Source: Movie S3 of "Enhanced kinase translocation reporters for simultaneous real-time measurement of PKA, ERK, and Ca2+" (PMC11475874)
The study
The authors build fluorescent kinase translocation reporters for the kinases PKA and ERK and test them in living cells with activators and inhibitors.

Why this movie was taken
To follow the ERK reporter in cells given two treatments in turn. The cells are HEK293 stably expressing eERK-KTR1.2/emiRFP670 and an ER-mTagBFP2 marker. One channel is visible, shown in orange-red and taken to be the ERK reporter. By design, this reporter is mainly nuclear when ERK activity is low and shifts to the cytoplasm when it is high. According to the paper, EGF (10 nM), which activates the ERK pathway, is added at 3 min, and forskolin (Fsk, 3 µM), which activates PKA, at 23 min. Widefield, 20× objective, 37 °C; single panel, one frame per minute, printed clock 0 to 59 min. No scale bar.

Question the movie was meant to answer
Does the distribution of the reporter between nucleus and cytoplasm change during the recording, and if so when, in which direction and in which cells?

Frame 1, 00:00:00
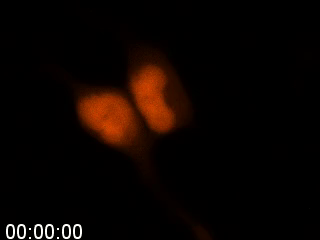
Both HEK293 cells are holding the ERK reporter in their nuclei, as expected when ERK activity is low. The reporter is a kinase substrate that carries nuclear import and export signals. In reporters of this design, unphosphorylated molecules are imported. Active ERK docks and phosphorylates them, which weakens import and favours export, so their distribution tracks the balance between ERK and opposing phosphatases, with a lag of minutes for transport.

EGF should drive its receptor through Ras, Raf and MEK to ERK. Forskolin will later make adenylyl cyclase produce cAMP and activate PKA. From other work, PKA can restrain ERK signalling through Raf-1 or promote it through Rap1 and B-Raf, depending on the cell, so the second addition asks whether PKA alters the ERK response or the reporter itself.

At 0 min, before either drug, the reporter fills an oval nucleus in one cell and an indented, bean-shaped nucleus in its neighbour, while the cytoplasm beside the indentation and in the thin process is much dimmer. Widefield imaging exaggerates this contrast somewhat, because thin cytoplasm contributes less light, but the sharp nuclear edge in the bean-shaped cell supports real accumulation. Both cells therefore start with room to show export.

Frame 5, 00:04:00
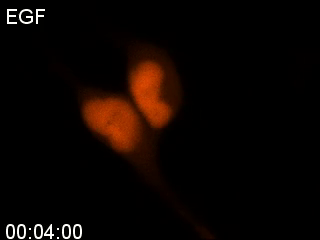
Both cells still hold the ERK reporter in their nuclei one minute after EGF: the cytoplasm beside the indented nucleus stays dim and the nuclear edge stays sharp. The nuclear pattern was steady from 0 to 3 min, with nuclei nearly five times brighter than nearby cytoplasm, giving a baseline of low ERK activity. ERK itself may already be switching on, since the signal must pass through Ras, Raf and MEK and enough reporter must then be phosphorylated and exported to shift the balance.

Cell shape changes first. Between 3 and 4 min, the cell with the bean-shaped nucleus draws in its angular lower corner and rounds its flank, while its nucleus shortens and bends more sharply. The neighbour's nucleus shifts toward the long process, and its notch deepens. In other cells, EGF remodels actin within a minute or so through Rac and PI3K, so an early receptor response is possible. Handling is at least as likely, because cells in a companion recording jolt in the same minute when forskolin, not EGF, is the first addition. Without a vehicle control the two cannot be fully separated.

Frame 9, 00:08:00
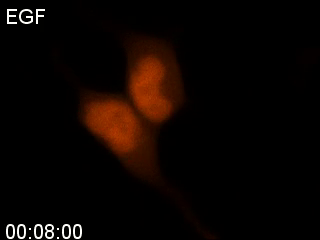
Both cells have begun exporting the ERK reporter, so EGF signalling has probably reached ERK within five minutes of addition. From 4 to 8 min both nuclei dim gradually, while the cytoplasm beside the indented nucleus and at the base of the neighbour's long process brightens. Bleaching alone would dim both compartments, so the opposite changes point to redistribution. Active ERK is probably phosphorylating reporter faster than phosphatases can reset it, tipping transport toward export. The nuclei remain brighter than the cytoplasm, so the shift is only partial. Its gradual course fits a pool draining through nuclear pores, which lags behind the kinase.

The cells also spread again. The cell with the indented nucleus regains an angular flank by 7 to 8 min, and its neighbour broadens at the process base as its nuclear notch smooths out. The earlier rounding was therefore brief; EGF-driven actin remodelling could explain this, but so could recovery from a disturbance during the addition.

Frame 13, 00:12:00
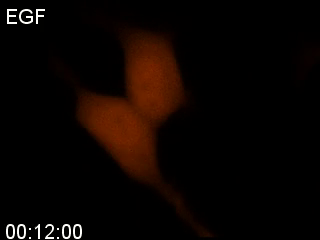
Both cells have now emptied most of their nuclear surplus of ERK reporter, so ERK activity has probably stayed high for several minutes after EGF. The indented nucleus is still distinct at 9 min, blurs into its cytoplasm by 10 to 11 min and is only faintly brighter than it at 12 min; its neighbour's nucleus fades on nearly the same schedule. The cell bodies keep their outlines, which argues against focus loss. The long process brightens too, showing that exported reporter spreads through the cytoplasm rather than staying near the nucleus.

Near-equal brightness does not mean that transport has stopped. Molecules probably still shuttle both ways, with export and import coming closer to balance. Cytoplasm above and below each nucleus weakens the contrast in widefield without reversing it, but a cell is usually thickest over its nucleus, so part of the remaining nuclear excess could be thickness.

Cell shape changes little now, so the export continues without the earlier rounding. No plateau is evident yet.

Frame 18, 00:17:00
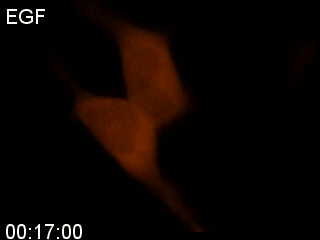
Both cells have now reversed their ERK reporter gradient, with the nuclei dimmer than the surrounding cytoplasm 14 minutes after EGF. The two compartments are almost indistinguishable from 13 to 14 min, and the nuclei begin to emerge as dim shapes around 15 to 16 min. By 17 min, cytoplasm stands out brightest in the notch of the indented nucleus, and in the neighbour along the side facing its partner and toward the process base.

Loss of nuclear import alone would let the reporter even out across the pores. Moving past equality implies active export against a gradient, probably by the exportin CRM1 powered by Ran-GTP. Sustained ERK activity probably keeps enough reporter phosphorylated to hold import down. Cytoplasm above and below each nucleus masks part of this depletion in widefield.

The nuclei are still darkening between 16 and 17 min, so a plateau is not established. Forskolin has not yet been added, so this shift belongs to the EGF phase.

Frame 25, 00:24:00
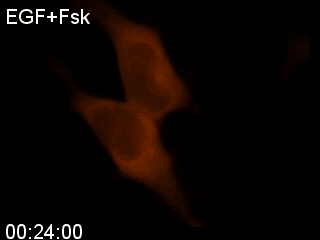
Both cells keep the ERK reporter out of their nuclei through 23 min, so ERK activity has probably stayed high for 20 minutes under EGF alone. The faint dim shapes of 17 min become well-outlined dark nuclei by 22 to 23 min, each ringed by brighter cytoplasm. The upper cell's indented nucleus has almost levelled off since 20 min, at about 60% of its brightest cytoplasm, so transport there is close to a new balance; the lower cell's nucleus is still falling slowly.

One minute after forskolin, the nuclei remain depleted. PKA may already be active, but nothing indicates reporter return, and the slightly clearer nuclear edges could continue the EGF trend or reflect focus.

Shape changes abruptly between 23 and 24 min: the lower cell broadens at its process base and its nucleus rounds, while its partner narrows. In other cells PKA loosens RhoA-driven contractility. However, a similar jolt accompanied EGF, and companion recordings show one at additions of EGF, forskolin or kinase inhibitors alike, which strengthens handling disturbance as the explanation for both.

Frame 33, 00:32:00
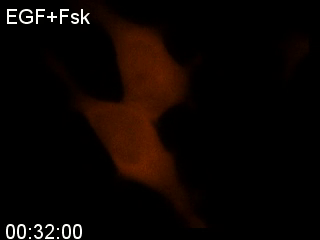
Both cells are letting the ERK reporter back into their nuclei, which suggests that net ERK phosphorylation of it is falling within minutes of forskolin. Depletion is deepest around 24 to 25 min, begins to ease by 25 to 26 min and is much weaker by 31 to 32 min, as nuclei climb from about 60% of their brightest cytoplasm to roughly 80%. Nuclei brighten while cytoplasm dims, so this is redistribution rather than defocus or bleaching. Neither nucleus has caught up: the upper cell's notch fades but stays brightest, and the lower cell's nucleus remains traceable.

PKA restraint of Raf-1 is a plausible cause: with less active ERK, phosphatases would reset the reporter and import would recover. In HeLa cells, forskolin with a phosphodiesterase inhibitor reversed EGF-driven ERK activity measured with a FRET sensor [PMC5247693]. EGF-receptor downregulation or ERK feedback could also contribute, and without an EGF-only control the timing cannot separate them. A direct PKA effect on reporter import also remains possible; in a companion recording forskolin alone left the reporter nuclear, so PKA does not simply expel it.

The upper cell's outer flank gradually hollows and bulges below, so this reshaping outlasts the jolt at 24 min. PKA acting on actin could contribute.

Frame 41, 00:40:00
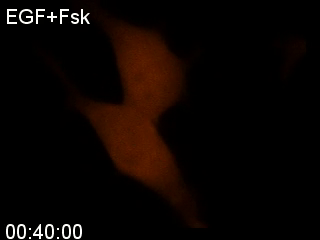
Both cells have refilled their nuclei enough to erase most of the EGF-driven gradient, so net phosphorylation of the ERK reporter has probably kept falling through 17 minutes of forskolin. The lower cell's dim oval nucleus is still traceable at 33 min, weakens by 35 to 36 min and has nearly merged with its cytoplasm by about 39 to 40 min, leaving the cytoplasm on its process side marginally brighter. The upper cell loses its bright notch over the same minutes, and its two compartments match at about 37 to 40 min. The two cells therefore recover in the same direction and on nearly the same schedule.

Small dim spots persist within the upper cell's nuclear region, probably nucleoli, which often exclude such reporters.

Even brightness shows a return toward transport balance, not yet the nuclear surplus seen before EGF, so some ERK activity may remain. Resetting and import are not inherently this slow: in a companion recording, an ERK inhibitor added after EGF restores bright nuclei within about eight minutes. The gradual course here therefore fits ERK activity that is lowered only partly or slowly, whether by PKA restraint or fading EGF signalling.

The lower cell also smooths its bumpy flank into a straighter edge, continuing the gradual reshaping.

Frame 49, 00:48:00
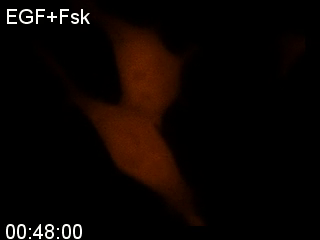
The upper cell is now tipping the ERK reporter back toward its nucleus, so its net phosphorylation has probably stayed low, or kept falling, 25 minutes into forskolin. Its nuclear region, about level with the cytoplasm at 40 min, becomes roughly 10 to 25% brighter by 48 min, depending on which cytoplasm is compared. Cytoplasm at the contact between the cells, nearly as bright as the cell bodies at 40 min, becomes a dimmer band by about 45 to 48 min. The probable nucleoli also stand out more, as expected if the surrounding nucleoplasm refills. The lower cell stays even, with no clear nuclear edge and almost no change in balance, so the two cells now diverge.

Neither cell has regained the strong nuclear surplus seen before EGF. Import and export are probably still close to balance, with residual ERK activity as one explanation. Thinning cytoplasm at the contact could mimic part of the upper cell's shift, because it also draws in its bulging outer flank over the same minutes. Bleaching contributes little, since total signal falls only about 2% in these eight minutes.

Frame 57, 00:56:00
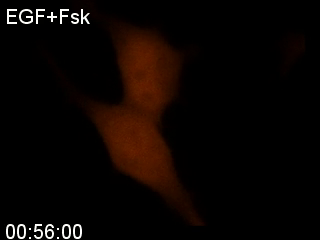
Both cells appear to shift the ERK reporter slowly back toward their nuclei, so its net phosphorylation has probably stayed low 33 minutes after forskolin. In the upper cell, the nuclear region now outshines the flanking cytoplasm by roughly 10 to 35%, and two probable nucleoli stand out as dim spots within it. The lower cell joins in later: fairly even at 48 min, it becomes brighter through its middle than at its process base by about 52 to 56 min, and its long process fades. Bleaching alone should not favour the nuclei, although thinning of the cell margins could.

The drift has no abrupt step, and the nuclear edges remain soft, far from the sharp surplus before EGF. Import therefore seems only slightly ahead of export, probably because some ERK activity persists. Slow resetting is a weaker explanation, since reporter in companion cells returned within minutes once ERK was inhibited. PKA restraint of Raf-1 and fading EGF signalling would both produce this course.

The lower cell also narrows slightly across its body, which could concentrate signal centrally by thickening it.

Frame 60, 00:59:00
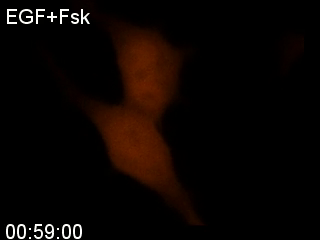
Neither cell moves its ERK reporter appreciably over these last three minutes, so import and export are probably close to balance, or drifting too slowly to see in this time. The upper cell still holds a modest, soft-edged nuclear excess around its probable nucleoli. The lower cell is slightly brighter through its middle, in a ring around one faint dim spot that is probably a nucleolus. This fits weak reporter return, but without a nuclear boundary, and with the cell narrowing, thickness could explain it.

Over the whole recording, both cells export reporter within about five minutes of EGF, remain depleted at 23 min, and begin to lose that gradient at about 25 to 26 min, two to three minutes after forskolin. Neither regains its starting nuclear surplus by 59 min: the upper nucleus ends roughly 10 to 30% brighter than its cytoplasm, against nearly fivefold at the start. Some remaining ERK activity is the likelier reason, because reporter in companion cells returned quickly under an ERK inhibitor. PKA restraint of ERK signalling fits the reversal, but without an EGF-only control, fading EGF signalling fits too.

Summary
The ERK reporter shuttles through nuclear pores. Unphosphorylated, it is imported. Phosphorylated by ERK, it is held back from import and exported, so its location reports ERK against phosphatases with a lag of minutes. Both HEK293 cells begin with reporter concentrated in sharply bounded nuclei, nearly five times brighter than nearby cytoplasm. After EGF at 3 min, their nuclei dim and cytoplasm brightens by 8 min, the compartments nearly match at 12 to 14 min, and nuclei become dimmer than cytoplasm by 17 min. This depletion deepens to about 60% of the brightest cytoplasm by 23 min, showing net export beyond simple equalisation and probably sustained ERK activity.

Forskolin is added at 23 min. Depletion is deepest at 24 to 25 min, eases from about 25 to 26 min and is nearly gone in both cells by 36 to 40 min. The upper cell then gains a modest nuclear excess from about 45 min, roughly 10 to 30% by the end, while the lower cell ends nearly even. PKA restraint of Raf-1 could explain the reversal, but so could EGF-receptor downregulation or ERK feedback.

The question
Yes, the distribution changes in both directions, in both cells that can be judged. Reporter moves from nucleus to cytoplasm after EGF: 0 min shows bright nuclei, 12 min near-equality, and 24 min dark nuclei ringed by brighter cytoplasm. It moves back from about 25 to 26 min, after forskolin, and the gradient is nearly erased by 40 min. At 59 min only the upper cell has a convincing, weak nuclear excess, and neither regains its starting pattern.

The movie answers the question clearly for the direction and approximate timing of both shifts, but only partly for the extent of late nuclear return. It does not show that forskolin caused the reversal. Forskolin is a credible cause: in HeLa cells, forskolin with a phosphodiesterase inhibitor reversed EGF-driven ERK activity measured by FRET [PMC5247693]. A third cell at the field's edge is too faint and incomplete to judge.

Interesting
Reporter return is incomplete 36 minutes after forskolin. In a companion recording, the ERK inhibitor VX11e added after EGF restores bright nuclei within about eight minutes, so slow resetting is unlikely and residual ERK activity is the better explanation. I am confident of the incomplete return, moderately confident of this cause. Adding VX11e at 59 min would test it in these cells; EGF alone, with vehicle at 23 min, would test whether forskolin matters.

Both cells change shape within about a minute of each addition, then partly settle, while the upper cell's outer flank keeps remodelling after forskolin. Companion recordings show similar jolts when other compounds are added, so handling disturbance is the likeliest cause of the jolts, perhaps with PKA acting on actin later. Vehicle additions with an actin marker, with and without PKA inhibition, would separate these.

The two cells lose their nuclear depletion at about the same time, but the upper cell then gains nuclear excess sooner and more strongly. Differences in ERK signalling, transport or thickness could explain this; confidence is low with two cells. Confocal ratios with a nuclear marker, across many cells, would test it.

